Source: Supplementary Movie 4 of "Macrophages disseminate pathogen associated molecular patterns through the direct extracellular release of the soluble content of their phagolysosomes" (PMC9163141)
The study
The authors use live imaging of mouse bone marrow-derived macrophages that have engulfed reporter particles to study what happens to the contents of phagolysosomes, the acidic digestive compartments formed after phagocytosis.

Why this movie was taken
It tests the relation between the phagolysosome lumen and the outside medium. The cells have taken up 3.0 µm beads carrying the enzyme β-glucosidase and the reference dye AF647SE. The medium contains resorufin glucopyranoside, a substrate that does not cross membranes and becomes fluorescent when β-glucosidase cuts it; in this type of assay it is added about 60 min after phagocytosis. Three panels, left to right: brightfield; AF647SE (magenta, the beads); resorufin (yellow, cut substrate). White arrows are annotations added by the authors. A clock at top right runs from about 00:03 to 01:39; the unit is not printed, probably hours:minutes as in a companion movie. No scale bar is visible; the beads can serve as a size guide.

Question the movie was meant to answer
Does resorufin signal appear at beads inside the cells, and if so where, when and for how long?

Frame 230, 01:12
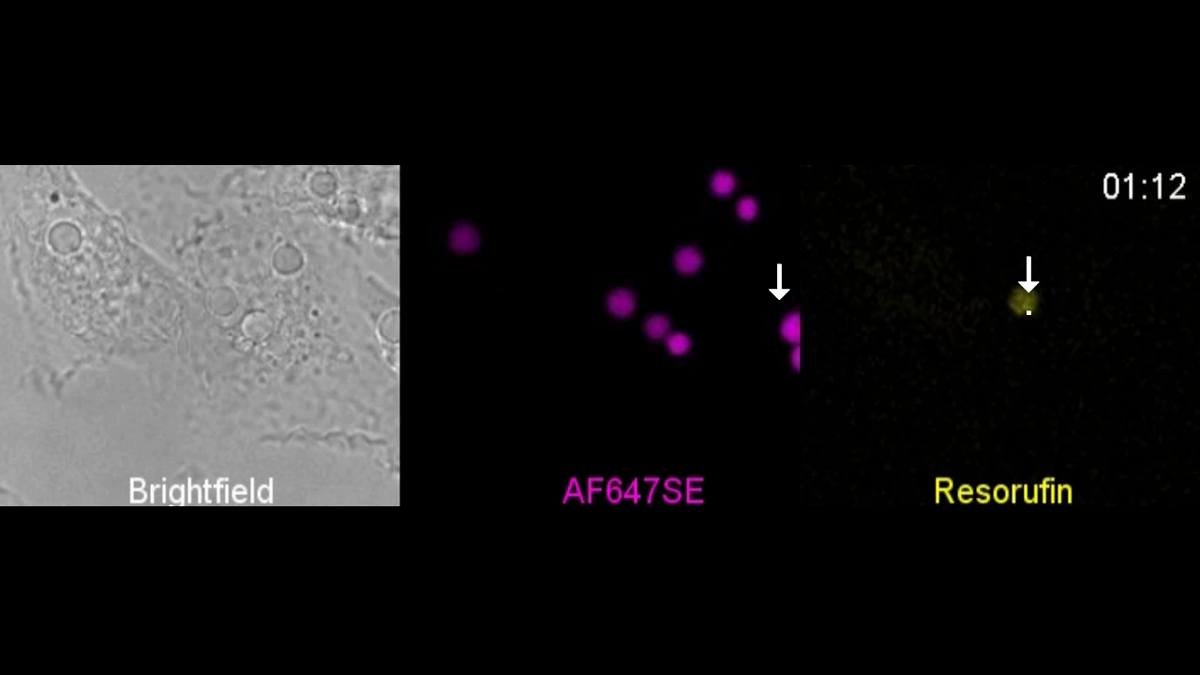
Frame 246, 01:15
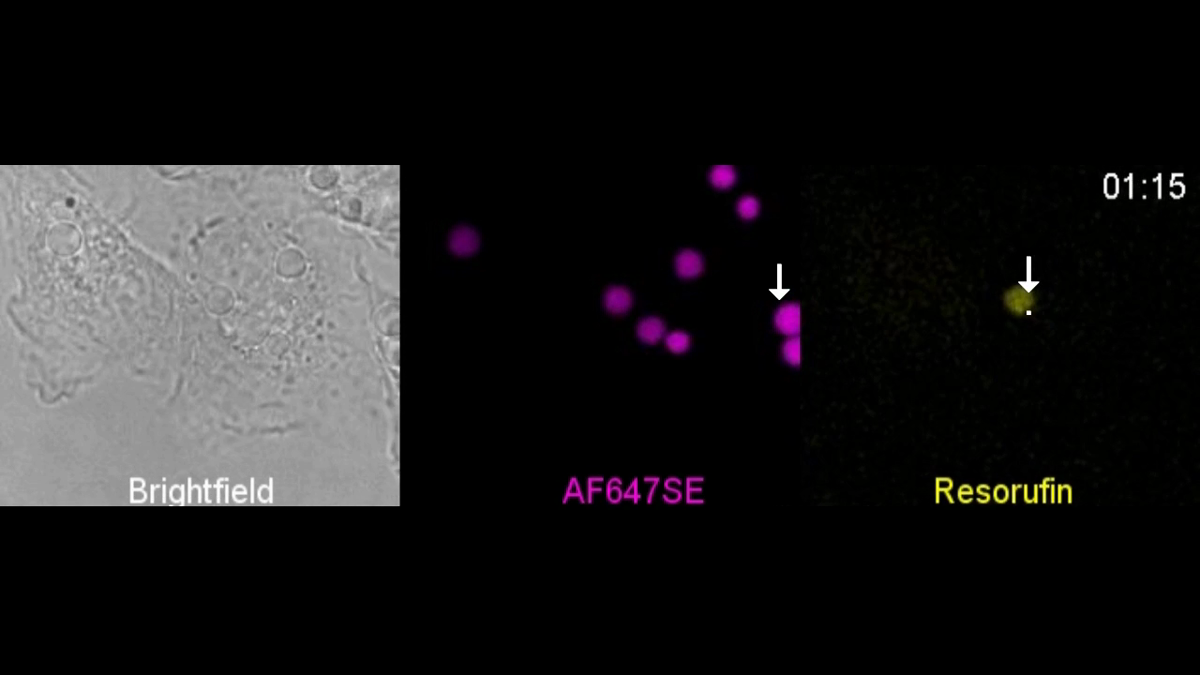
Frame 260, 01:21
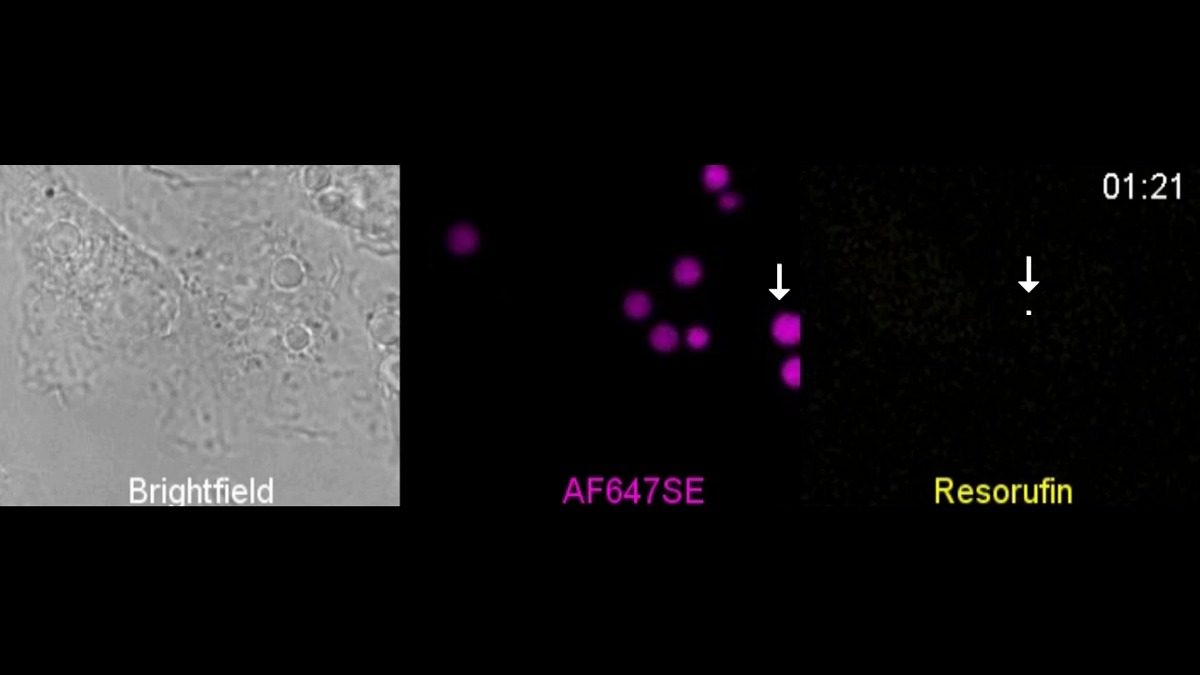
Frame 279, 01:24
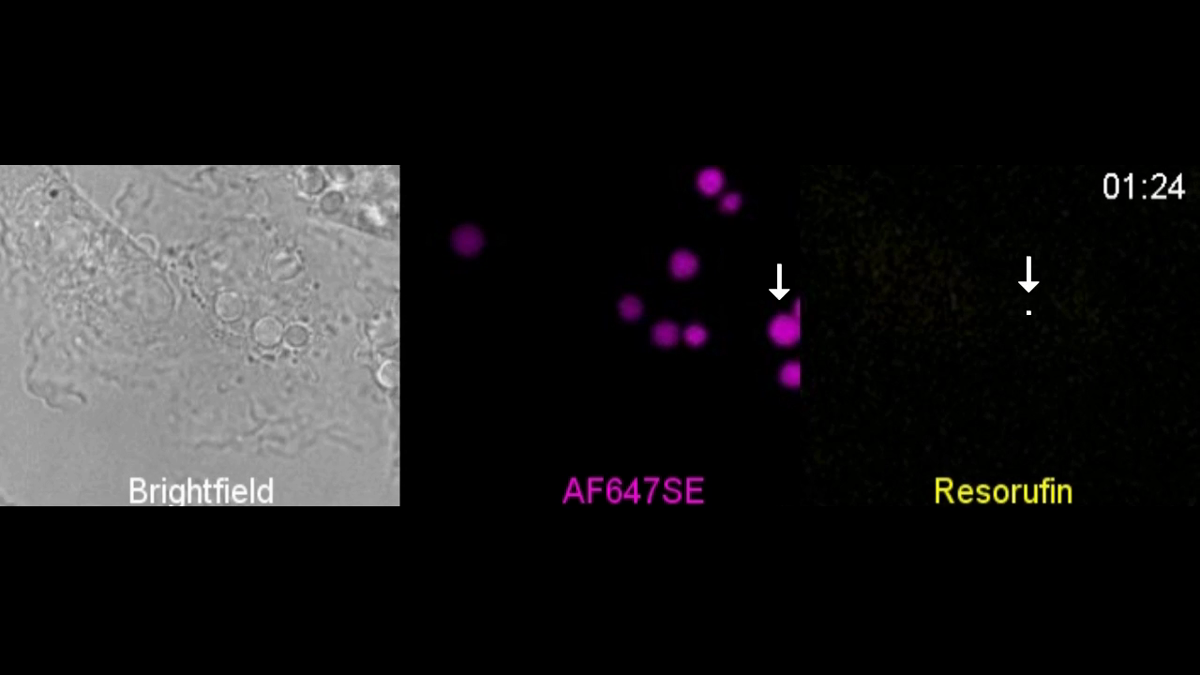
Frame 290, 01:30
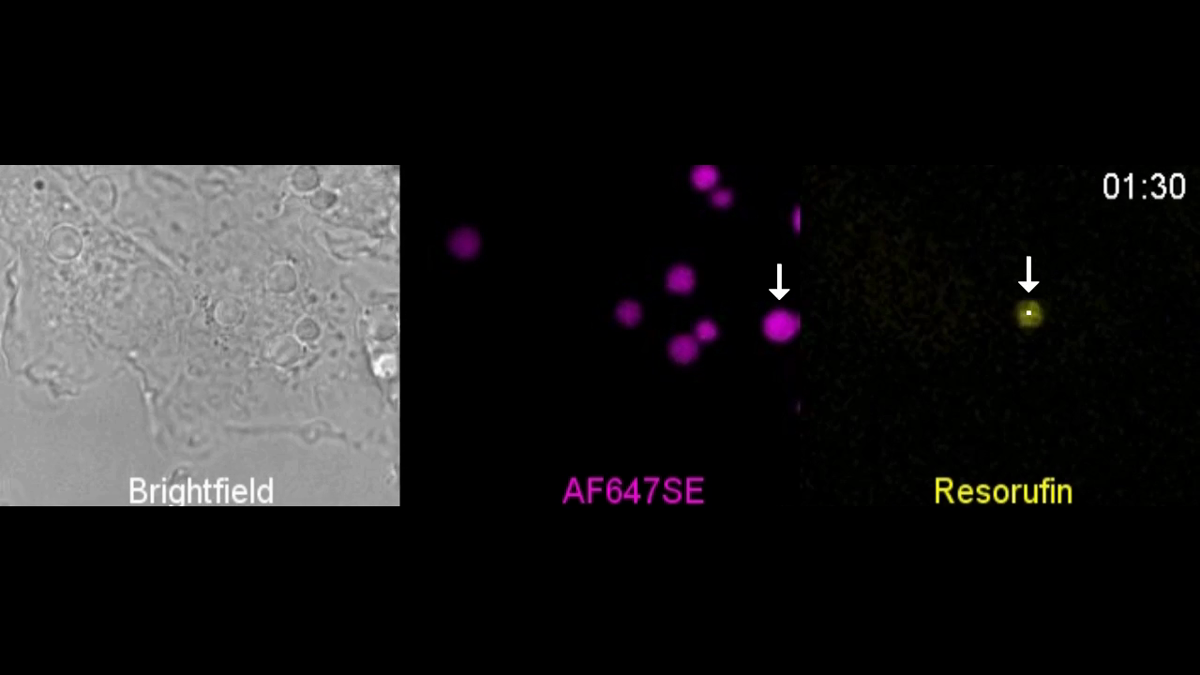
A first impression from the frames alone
One compartment gains and loses cut substrate twice while its neighbours stay dark. Frames: bead-sized resorufin is present at 01:12-01:15, absent at 01:18-01:27, present at 01:30-01:36 and almost gone at 01:39. The partner bead, the small bead and the right-hand bead in the same macrophage never rise. Known: the substrate does not cross membranes, so enzyme and substrate must have met in this lumen. Inference: this compartment repeatedly exchanges with the medium or repeatedly receives endocytosed fluid. Two events in one of at least four phagolysosomes of the same cell suggest compartment-level predisposition, such as membrane composition, proximity to the plasma membrane or a persistent docking site. Alternatively, only this bead keeps active enzyme. Two events cannot separate predisposition from chance.

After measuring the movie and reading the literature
One compartment opens twice; neighbours stay dark
In one macrophage, the compartment around 1 of 4 swallowed beads lights up twice, 18 minutes apart, as if it briefly opened to the outside; the paper already reports and plots such repeats, and nothing measured here shows that this compartment is special.

First, what could not be tested. No file shows that the silent beads carry working enzyme, and no medium dye or pH reporter is present. The one test of clustering that could be run, on Movie 5, came out against predisposition: among 34 beads, repeaters were no more frequent than random placement predicts (p 0.77, 0.84 and 0.38 at three thresholds), though its power is low.

A macrophage digests what it eats in sealed acidic compartments. Here the enzyme sits on the swallowed bead and its substrate only in the medium, so yellow means that the two have met.

The observation is real. There are 33 true time points, 3 min apart. On 1 of 4 beads in the central macrophage, yellow sits at zero for over an hour, reads 67-76 at 01:12-01:15, returns to zero for four samples, reads 72-92 at 01:30-01:36, and falls to 3 at 01:39; background SD is 0.5. The reference dye excludes focus loss. The other three beads stay within noise, except that the small bead is judged by eye only at the last two points.

That the compartment met outside substrate twice is the best reading, about 85%. Sharp pulses with dark neighbours fit brief opening better than slow endocytic delivery, and the paper adds dextran loss, no GFP entry and flashes within minutes of substrate addition with related reporters. Fusion itself is not seen here. Resorufin dims in acid, so a pulse may end by re-acidification rather than loss.

Predisposition is not shown. A second event falls on the same one of four beads by chance 1 time in 4. Movie 6 is the strongest hint, four onsets on one of two beads, but chance gives that 1 time in 8 and the field was selected. In Movie 3 four clustered phagolysosomes each discharge once, and none is seen to repeat.

The paper already reports the behaviour. The abstract calls events iterative; the text says certain phagolysosomes undergo several rounds and others none; Supplementary Fig. 2 plots repeated discharge and Supplementary Fig. 3b three resorufin flashes on one phagolysosome. The authors call events stochastic. The nearest other paper opened, PMC2920849, describes repeated actin flashes on fungal phagosomes, a different readout.

Verdict: a correct observation of a published behaviour. What remains is a question, whether opening once makes opening again more likely. It needs many cells, 1-min imaging of every bead, a shuffle within each cell, and terminal permeabilisation with substrate.

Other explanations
1. Only bead A carries active enzyme (15-20% as sole cause of dark neighbours). For: no positive control on B, small or right bead. Against: all carry AF647, but that does not report enzyme activity. Not excluded; it would remove any predisposition claim.
2. Endocytosed substrate delivered by vesicle fusion (about 8%). For: this movie alone cannot exclude it, and reviewer 2 raised it. Against: abrupt on/off, zero baseline for over an hour, neighbours in the same cell dark; flashes within minutes of substrate addition in the paper.
3. Pulses report pH rather than new entry (about 7% for pulse 2). Resorufin is dim in acid (established knowledge), so the fall may be re-acidification and the second rise re-neutralisation of retained product. Against: pulse 2 is slightly brighter (peak 92 vs 76) and resorufin should escape; neither is decisive, and no pH reporter is present.
4. Membrane rupture (under 5%). Against: LLOMe rupture in the paper gave GFP entry without the resorufin flash until cell death (Fig. 3c,d); bead A returns to zero.
5. Artefact of focus, arrow, tracking or repeated frames (under 2%): excluded by checks.
6. Neighbours fired before imaging or between 3-min samples: cannot be excluded.

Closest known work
PMC9163141 (source; opened): same phenomenon and same repeats, plotted with a sister enzyme/substrate pair. What is left: no within-cell comparison of repeating and silent beads in the parts read; this movie gives one such cell, too few to be a finding.
PMC2920849 (opened at keyword passages): repeated actin flashes on individual Cryptococcus phagosomes, linked to permeabilisation; shares repetition on one phagosome, differs in readout (actin), in a live fungus, and in flashes being extremely rare on latex beads.
PMC2796722 (search opening only): V-ATPase retrieval before exocytosis of indigestible material; terminal expulsion rather than re-opening.
PMC9302974 (search opening only): stochastic phagolysosome acidification; related to the chance rival.
Other searches gave nothing closer.

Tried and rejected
Frame duplication, focus loss, arrow overlap and tracking swaps as causes of the pulses. The first per-bead measure was contaminated by the arrow and clock and replaced. Excess of repeaters in Movie 5: none at three thresholds; the measure does find the visible flashes (peaks 61-81), but 4-min sampling, clusters and few events give low power, and the null is not blocked by cell. One privileged compartment in every cell: rejected by Movie 3. A weak Movie 6 rise at frame 45 (5.6) was not counted; counting it would make five onsets (chance 1/16). Cannot be run on these files: terminal permeabilisation to score enzyme on dark beads, independent medium dye, and pH readout on bead A.

